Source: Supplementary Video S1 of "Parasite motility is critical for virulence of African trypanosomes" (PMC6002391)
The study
The authors change LC1, a subunit of the outer arm dynein motors of the flagellum, in bloodstream-form Trypanosoma brucei, and examine how the parasites swim and how they behave in infected mice.

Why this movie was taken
Dense red blood cells make trypanosomes hard to follow in undiluted blood, so mice were infected with parasites expressing mCherry, a red fluorescent protein that marks the parasite cells (shown here in grey). Whole blood was taken by cardiac puncture 2-3 days after infection, heparinized, kept at 37 °C for 5 min, loaded into a pre-warmed chamber and filmed within 15 min by fluorescence video microscopy (20x objective, 30 frames/s). The file opens with a title card; a clock is printed at top left and reads 00:00:23 at the end. No scale bar is seen in the frames checked. The text does not say whether these parasites are wild type or LC1 mutant, or whether the lighting changes during the clip.

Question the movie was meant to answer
What can be seen of individual parasites in undiluted whole blood, and what do they do during the recording?

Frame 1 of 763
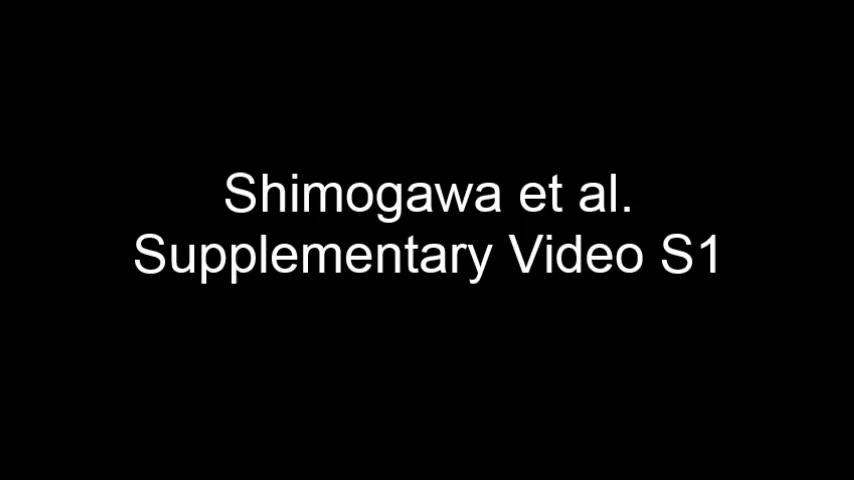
The system is the bloodstream form of Trypanosoma brucei, an extracellular parasite that lives among the host's red cells. Each cell is slender, and its single flagellum runs along the body, attached laterally with its tip at the anterior end. From other work, dynein motors on the axoneme's outer doublets, fuelled by ATP, slide neighbouring microtubules and bend the flagellum. Waves usually start at the tip and travel toward the base, pulling the cell forward tip first; base-to-tip beats can reorient it. Because the flagellum is fixed to the body, each beat also twists and bends the whole cell. LC1 is a light chain of the outer arm dynein, thought to help regulate its force or beat pattern, so changing it tests how much normal propulsion matters for infection.

In whole blood, crowded red cells both obstruct the parasite and give it surfaces to push against, while hiding it from view. Cytoplasmic mCherry, if it fills the cell as expected, should reveal body shape and displacement, but not the flagellum separately or the unlabelled red cells. This frame is only the title card, so no parasite is visible yet, and its motility, number and genotype remain open.

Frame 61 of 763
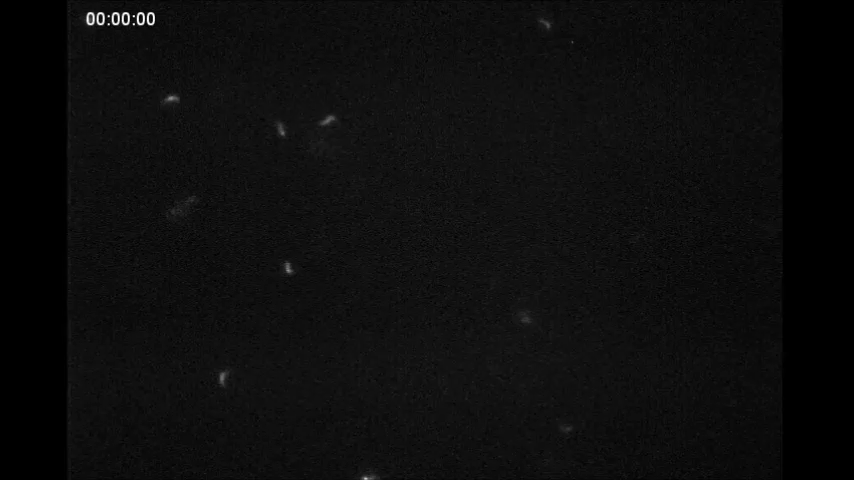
The parasites are dispersed through the blood as single cells, mostly many body lengths apart, so each is probably dealing mainly with the unlabelled red cells packed around it rather than with other trypanosomes. mCherry reports about nine or ten cells, several clearly short arcs or kinked rods. Such bends fit a flagellum fixed along the body and flexing it as it beats, but one image cannot prove beating: a trypanosome's microtubule corset also gives it a curved shape at rest, and a tilted cell looks shortened.

A few cells are only faint, broad smudges, probably because they lie deeper in the chamber, where defocus and scattering by red cells spread their light; for the elongated smudge, fast movement during the exposure is another possibility. Dimness therefore need not mean low expression or poor health. With the clock at zero, this is the starting distribution, and neither motility nor genotype can be judged yet.

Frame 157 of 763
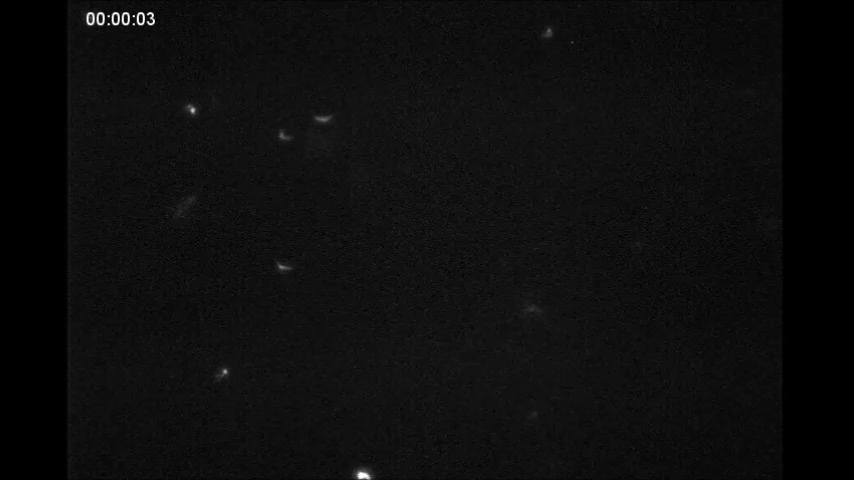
The parasites are alive and beating: well-lit cells repeatedly rebend between arc, hook, kinked rod and compact spot, with new shapes every half second. Neighbours change shape independently, which passive flow or a fixed corset curvature would not explain; dynein-driven flagellar bending, passed to the body through its lateral attachment, probably does. The compact bright forms are likely cells folded or turned end-on, stacking their mCherry along the line of sight.

This vigorous motion yields little travel for most cells, which stay within about a body length of their start over three seconds. The upper-left cell does better, moving steadily by nearly one and a half visible body lengths; a dim lower-right one shifts about two while fading, probably leaving focus. From other work, trypanosomes in infected mouse blood mostly swim persistently, and obstacles spaced like red cells speed them up (PMC3499580). Crowding alone therefore does not readily explain the poor progress; tight local packing, beats that mostly reorient the cells, or an LC1 defect remain possible. The elongated smudge keeps its place and axis, so defocus now seems likelier than fast swimming. The bottom-edge cell brightens as more of it enters view or focus.

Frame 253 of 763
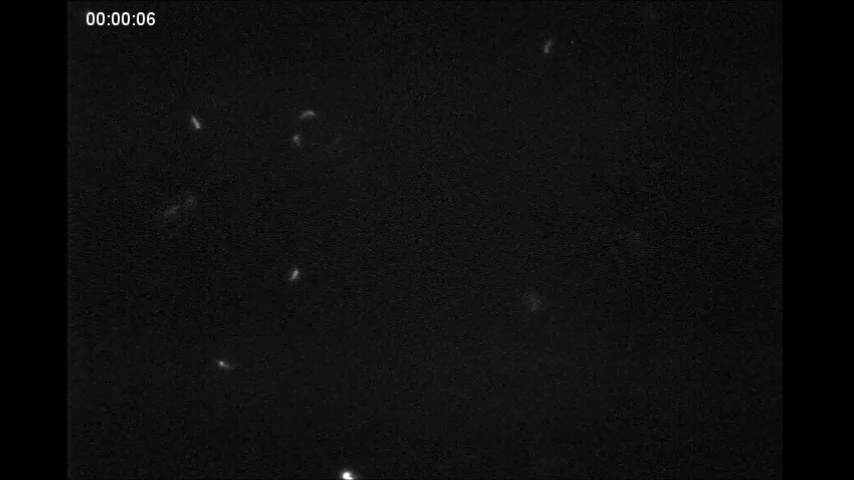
The parasites keep beating hard and still mostly work in place. Over three seconds, the well-lit cells shift by roughly a body length or less, and in different directions, so bulk flow of the blood cannot account for these shifts. Their own flagellar beating, working against the surrounding red cells, probably does. The upper-left and central cells each collapse to a compact bright spot and reopen within about half a second, so this form is a passing phase of bending or turning, not a rounded, damaged cell.

The neighbouring pair draws together from about three body lengths apart to just over one within a second or so, stays close briefly, then parts to about two, at one point bending as facing arcs. Without visible contact, this looks like a chance approach.

The elongated smudge stays put but its light redistributes, ending as two lobes. This suggests a moving, out-of-focus body, though two overlapping cells or a dividing cell would also fit. The dim lower-right cell is lost from view, probably by leaving the focal depth.

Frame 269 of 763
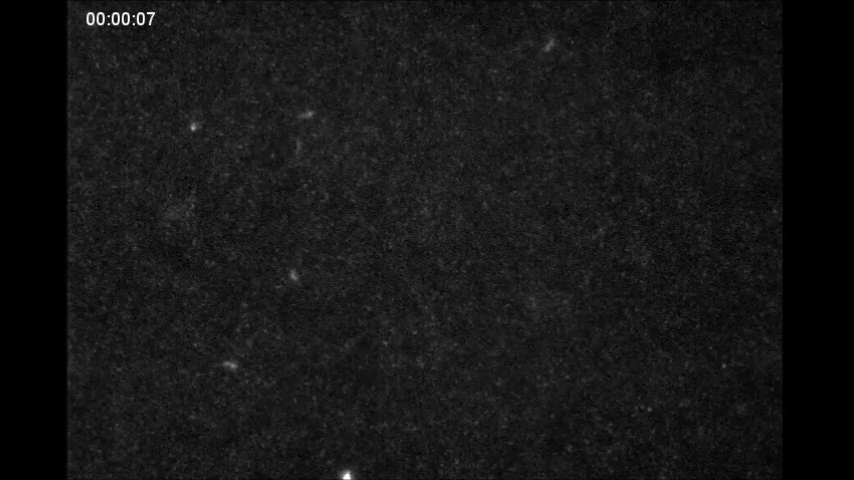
The parasites keep beating in place while the blood around them starts to become visible. Over about half a second, the upper-left cell bends from a rod into a hook, then folds or turns into a compact bright spot with hardly any travel. The central cell reverses its tilt, the upper-right one bows and straightens, and the lower member of the pair opens from a kink into a shallow arc. Each cell reshapes on its own schedule, as expected if its own flagellum drives it.

A grainy texture rises across the whole field late in the interval. Its speed and uniformity argue against a cellular response such as mCherry leaking from parasites; added transmitted light is more likely, with the grains probably being packed red cells, clearly smaller than a trypanosome is long. The faintest parasites sink into this background through lost contrast, so their fading is no evidence of death or departure.

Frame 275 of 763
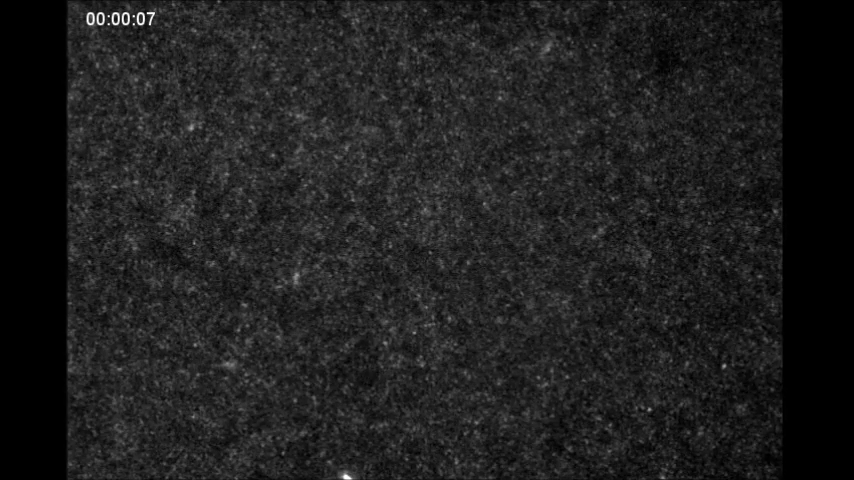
The parasites probably keep beating, but the blood around them now nearly drowns their mCherry signal. Over about 0.2 s, the central cell swings from one tilt through near-upright to a slight opposite lean without leaving its place. Such a quick change fits flagellar bending or rolling of the attached body. The upper-left cell stays compact, spreading only briefly, and the cell at the bottom edge flattens as less of it shows.

The grain keeps strengthening across the field, and many of its bright points hold position as it does. If these are packed red cells, the blood is essentially still over this interval, which supports the view that the parasites' reshaping is their own work rather than carriage by flow. Some points could instead be fixed features of the chamber or optics.

The neighbouring pair and the upper-right cell fade where they lie as the background rises, so lost contrast explains this better than swimming away or dying.

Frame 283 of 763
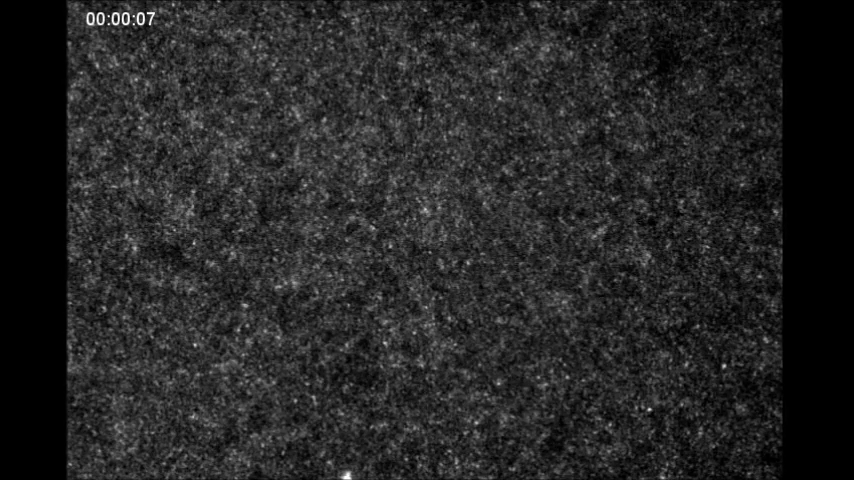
The red-cell layer now hides nearly all the parasites, and no new parasite behaviour can be read from most of the field. Over about 0.3 s the central cell's mCherry sinks into the strengthening grain where it lies, and the upper-left, upper-right and lower-left cells are lost the same way. Their fading together, without travel, again points to lost contrast rather than to cells swimming off or dying.

Only the cell at the bottom edge still stands out. Its visible part changes from a slanted sliver to a small upright nub, which fits continued flagellar bending, although most of its body is out of view.

Many grains and darker patches keep their places as they sharpen. If these are packed red cells, the blood still shows no bulk flow. A beating trypanosome should jostle the red cells touching it, but no such local stirring can be made out yet, perhaps because the interval is so short.

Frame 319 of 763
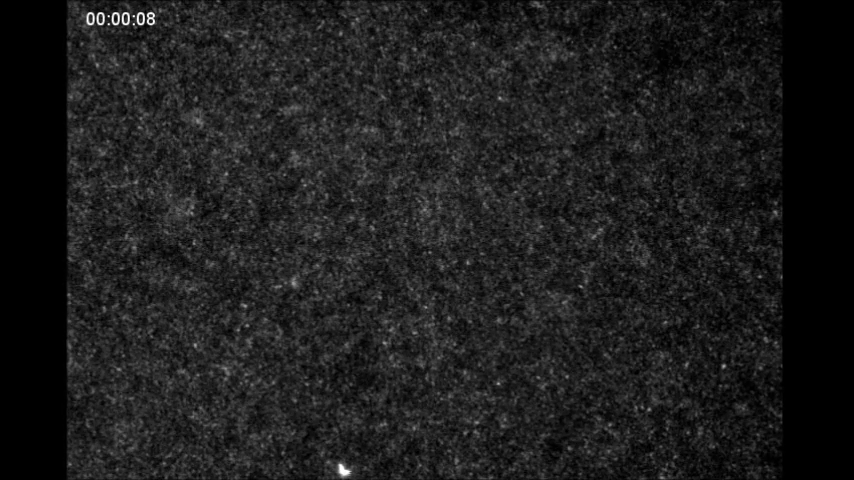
The one parasite still clearly visible keeps beating. Over about 1.2 s, the cell at the bottom edge goes from a small nub to a slant, a hook, a flattened arc and finally a bright L, as a little more of it comes into view. Repeated rebending at nearly the same place fits flagellar waves passed to the attached body, with at most a small advance, although its hidden part could also be rolling or tilting. Its mCherry outshines the grain throughout, so fluorescence excitation evidently stays on and this cell probably lies near focus.

The grain peaks around mid-interval, then fades across the whole field. This reversal within about half a second supports a lighting change over mCherry leakage or cell death. Many grains and patches dim in place, so the probable red-cell layer still shows no bulk flow, and no local stirring can be resolved. Faint smudges may be parasites re-emerging, but they are too weak to match to earlier cells.

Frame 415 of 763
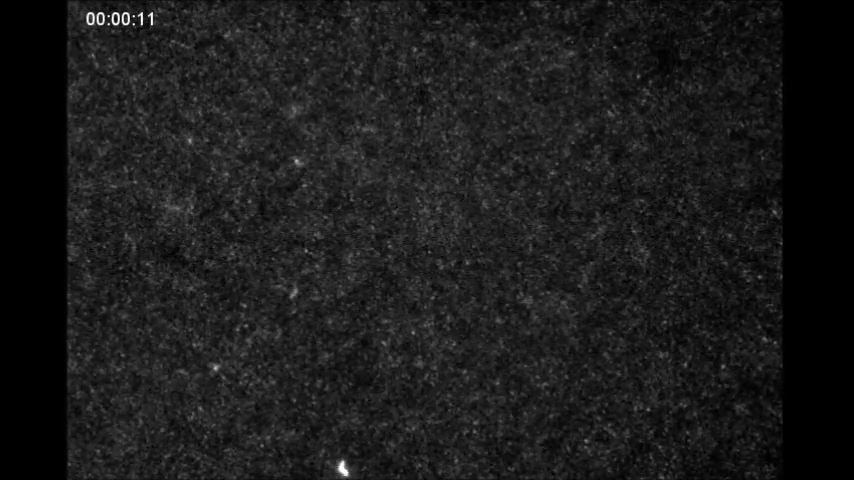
The parasites survive the bright interval and are still beating. The background drops to a steady intermediate level within about 0.3 s, and mCherry from at least five more cells emerges from the grain, each near where an earlier cell was lost: the central cell, the lower-left one, both members of the pair and, late and weakly, the upper-left one. The upper-right cell also shows faintly, as a rod that reverses its tilt.

The central cell turns from a compact spot into an upright rod, then a slanted bend. It shifts by perhaps half a body length past a faint streak that does not move, so the cell probably moved itself. The lower member of the pair now lies about one and a half body lengths from where it was last clear, while the upper one has hardly left its place, so the two have separated further. The bottom-edge cell keeps rebending, between slant, arch, upright form and bent rod, almost in place.

Continued beating with little travel fits flagellar waves working against crowded red cells, although a motor defect still cannot be excluded. The grain pattern stays put to within a small fraction of a body length, giving no sign of bulk flow.

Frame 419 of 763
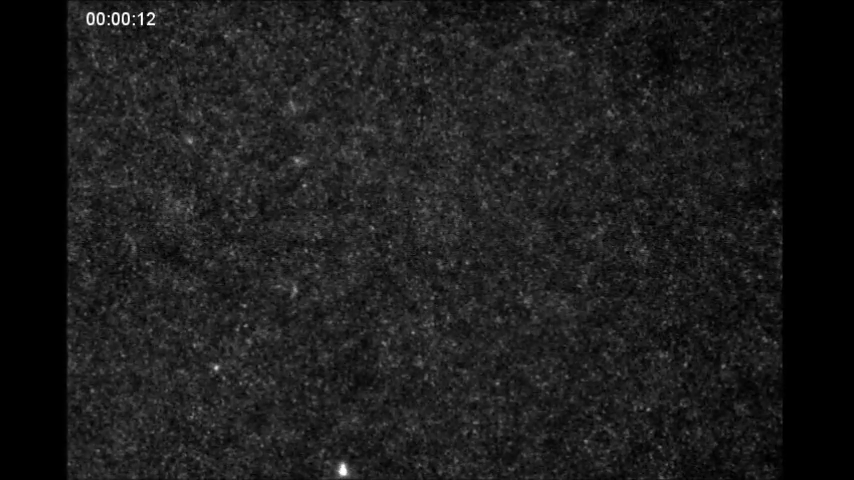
The parasites keep rebending within about 0.13 s and gain no measurable distance. The bottom-edge cell passes from a bent rod through a leaning sliver to a short upright form, while the central cell swings from a slant to near-upright. The upper member of the pair, only a faint patch, tightens into a thin tilted rod, perhaps turning or coming into better focus, though it barely clears the grain. The upper-left cell brightens as a compact spot and starts to spread.

From other work, T. brucei beats about 18 times a second when swimming forward and about 13 when reversed (PMC3499580), so this interval could hold one or two beats. Shape changes this quick therefore fit dynein-driven bending passed to the attached body, with some rolling possible. At this frame rate and contrast, neither beat frequency nor wave direction can be read, so tip-to-base beats cannot be told from reversed ones.

The small spots and the faint streak beside the central cell hold their places, again giving no sign of bulk flow. The interval is too short to judge net swimming or an LC1 defect.

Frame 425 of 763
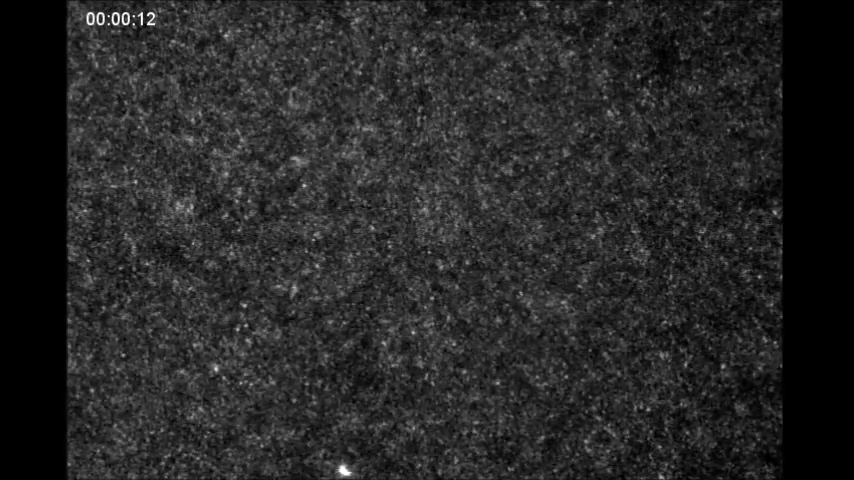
The parasites probably keep beating while the blood around them brightens again and starts to hide them. Over about 0.2 s, the cell at the bottom edge goes from a short upright form to a slanted, bent wedge in almost the same place, as expected if its flagellum bends or rolls the attached body. The upper member of the pair curls from a thin rod into a deep hook before blurring into the grain, which a bending parasite would do and a fixed speck would not, though its contrast is low.

The central cell fades where it lies, as do the lower member of the pair and the upper-left cell. The grain rises over the whole field at once, for a second time, so a repeated lighting change again explains this better than mCherry loss or cells leaving. The patches that sharpen keep their places, so the probable red-cell layer shows no bulk flow, and no local stirring by a parasite can be resolved yet.

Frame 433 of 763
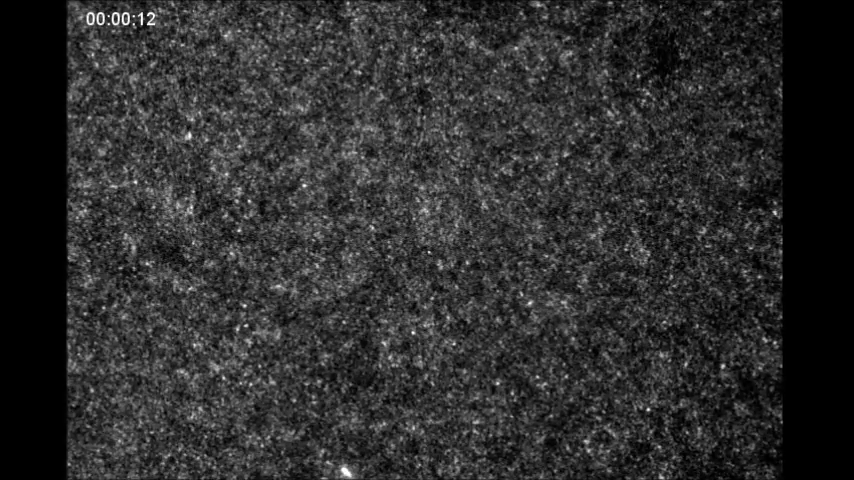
The parasites are now almost entirely hidden by the blood, and the bottom-edge cell shows their beating best. Over about 0.27 s its mCherry goes from a compact wedge to a flatter sliver and then a short, slanted rod in the same place, as flagellar bending or rolling of the attached body would produce.

The central cell loses its upright outline, leaving a short, flatter streak beside it. A streak already lay there, motionless, before the grain rose, so this is probably background brightening as the cell's contrast falls rather than the cell swinging over. The hooked upper member of the pair and the lower-left cell sink into the grain where they lie.

A bright speck appears late on the left, at the place where the upper-left cell had just faded. It is probably that parasite drawn into a compact form, folded or end-on, which concentrates its mCherry enough to clear the grain; a red cell catching the light is less likely. Most grains keep their places as they sharpen, so the blood still shows no bulk flow.

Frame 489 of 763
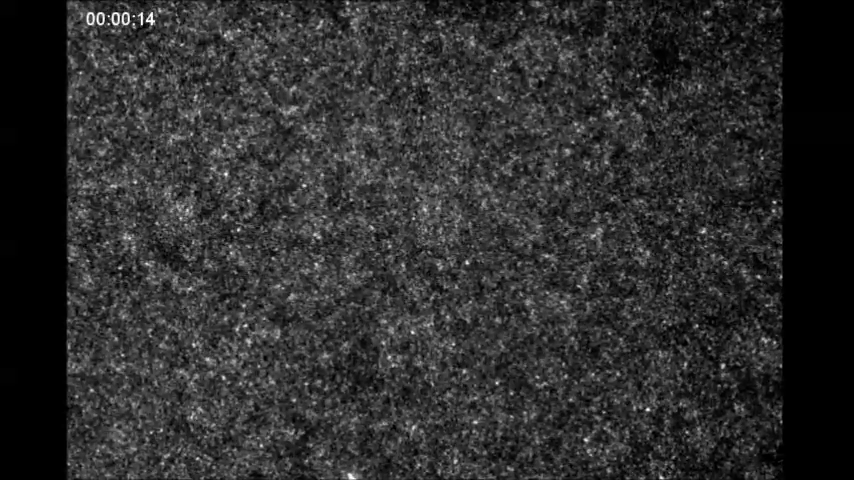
The parasite at the bottom edge is still beating, and it remains the only one whose outline can be followed. Over about 1.9 s its mCherry goes from a slanted rod to a small arch, a compact spot, an oppositely tilted wedge and finally a small nub. This rebending in almost the same place again fits flagellar waves bending or rolling the attached body. The smaller final nub suggests that it has tilted or drawn slightly out of view, not that it has stopped.

The hidden parasites have probably not stopped either. Faint local changes continue in the grain where the upper-left, central and lower-left cells and the upper member of the pair were lost, and more weakly right of centre, while stretches of blood without a parasite stay much steadier. Bending, mCherry-filled bodies would do this, and jostled red cells may add to it. The speck on the left is gone within about 0.3 s, as expected of a passing compact posture.

The grain peaks near mid-interval and then eases. A faint V shape then emerges at the place of the pair's upper member, possibly that cell regaining contrast. The larger patches and many grains hold position for nearly two seconds, so the probable red-cell layer still shows no bulk flow.

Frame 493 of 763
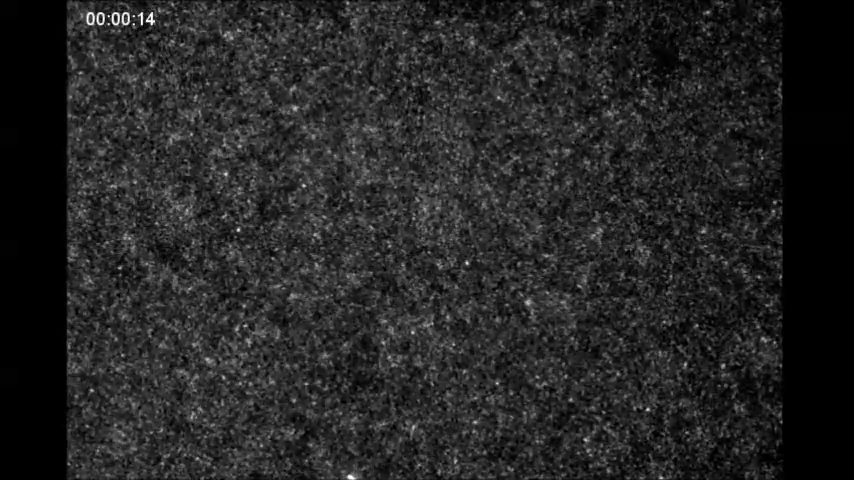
The background from the blood falls again, and little parasite behaviour can be resolved in about 0.13 s. The bottom-edge cell stays bright with mCherry while the grain dims, and its visible part flattens slightly from a nub to a low sliver in the same place. That fits a small bend or roll of the attached body, but too little of the cell is in view to tell it from a slight withdrawal.

The V shape at the place of the pair's upper member contracts to a compact speck that still stands out. A bent parasite folding or turning end-on would do this, though the grain is too strong to be sure. A short bright patch right of centre lies where a dim parasite was seen before the grain first rose, so it may be that cell re-emerging, and a faint spot marks the lower-left cell's place.

The bright pinpoints hold position but dim in step with the rest of the grain. They are therefore probably red cells or debris lit by the same transmitted light rather than a self-luminous source, and their stillness again argues against bulk flow.

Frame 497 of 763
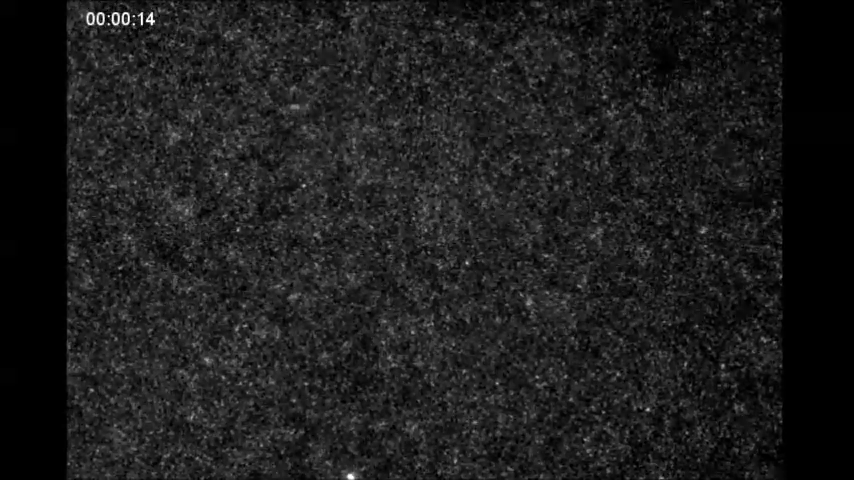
The parasite at the bottom edge is still the clearest one. Over about 0.13 s its visible part goes from a low, tilted sliver to a compact, brighter spot in the same place, as if the body folded, turned toward end-on or edged slightly further into view. Flagellar bending or rolling of the attached body would do this, but one small change in a mostly hidden cell cannot tell these apart. Its mCherry stays strong while the grain dims, which again fits falling transmitted light with fluorescence excitation still on.

The upper member of the pair spreads from a compact speck into a short bar that gains contrast as the grain falls, as a labelled cell should, so it is probably re-emerging while rebending. The patch right of centre persists at the place of the dim parasite seen earlier, but with the grain still strong it cannot be told from a brighter patch of blood. Faint spots hold the places of the lower-left and central cells, too weak to read a shape.

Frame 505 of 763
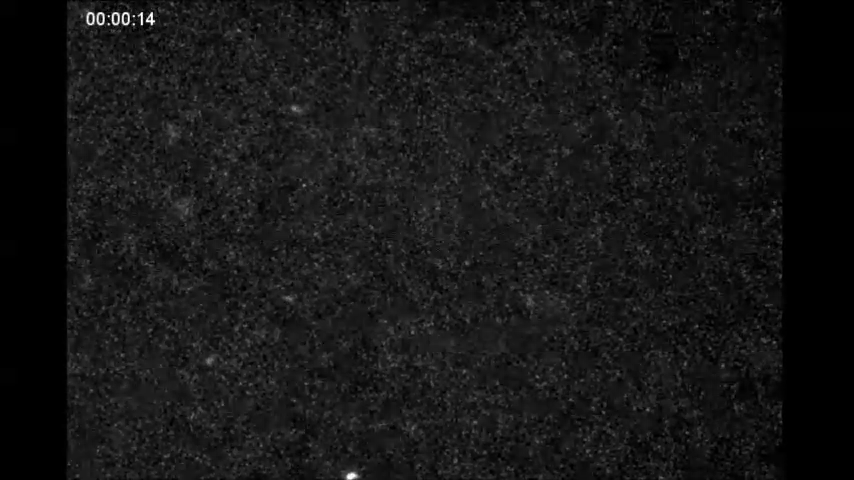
The parasites are re-emerging from the blood, still in place and probably still beating. Over about 0.27 s the grain drops further, while mCherry from the upper member of the pair and from the lower-left cell stands out more clearly. The upper one goes from a short, flat bar to a tilted, compact spot, consistent with a body bending or turning end-on. A short streak near the central cell's last place persists and is probably that cell, and the upper-left cell is only a faint patch. The lower member of the pair, visible before the second bright spell, has not yet come back.

The bottom-edge cell spreads from a compact spot into a wider, slightly tilted form, as a small bend, roll or advance into view would produce. The patch right of centre brightens briefly, then weakens, while staying where the dim parasite lay earlier; an out-of-focus cell that bends or tilts could do this. No cell shows clear net travel, but the interval is too short to judge swimming.

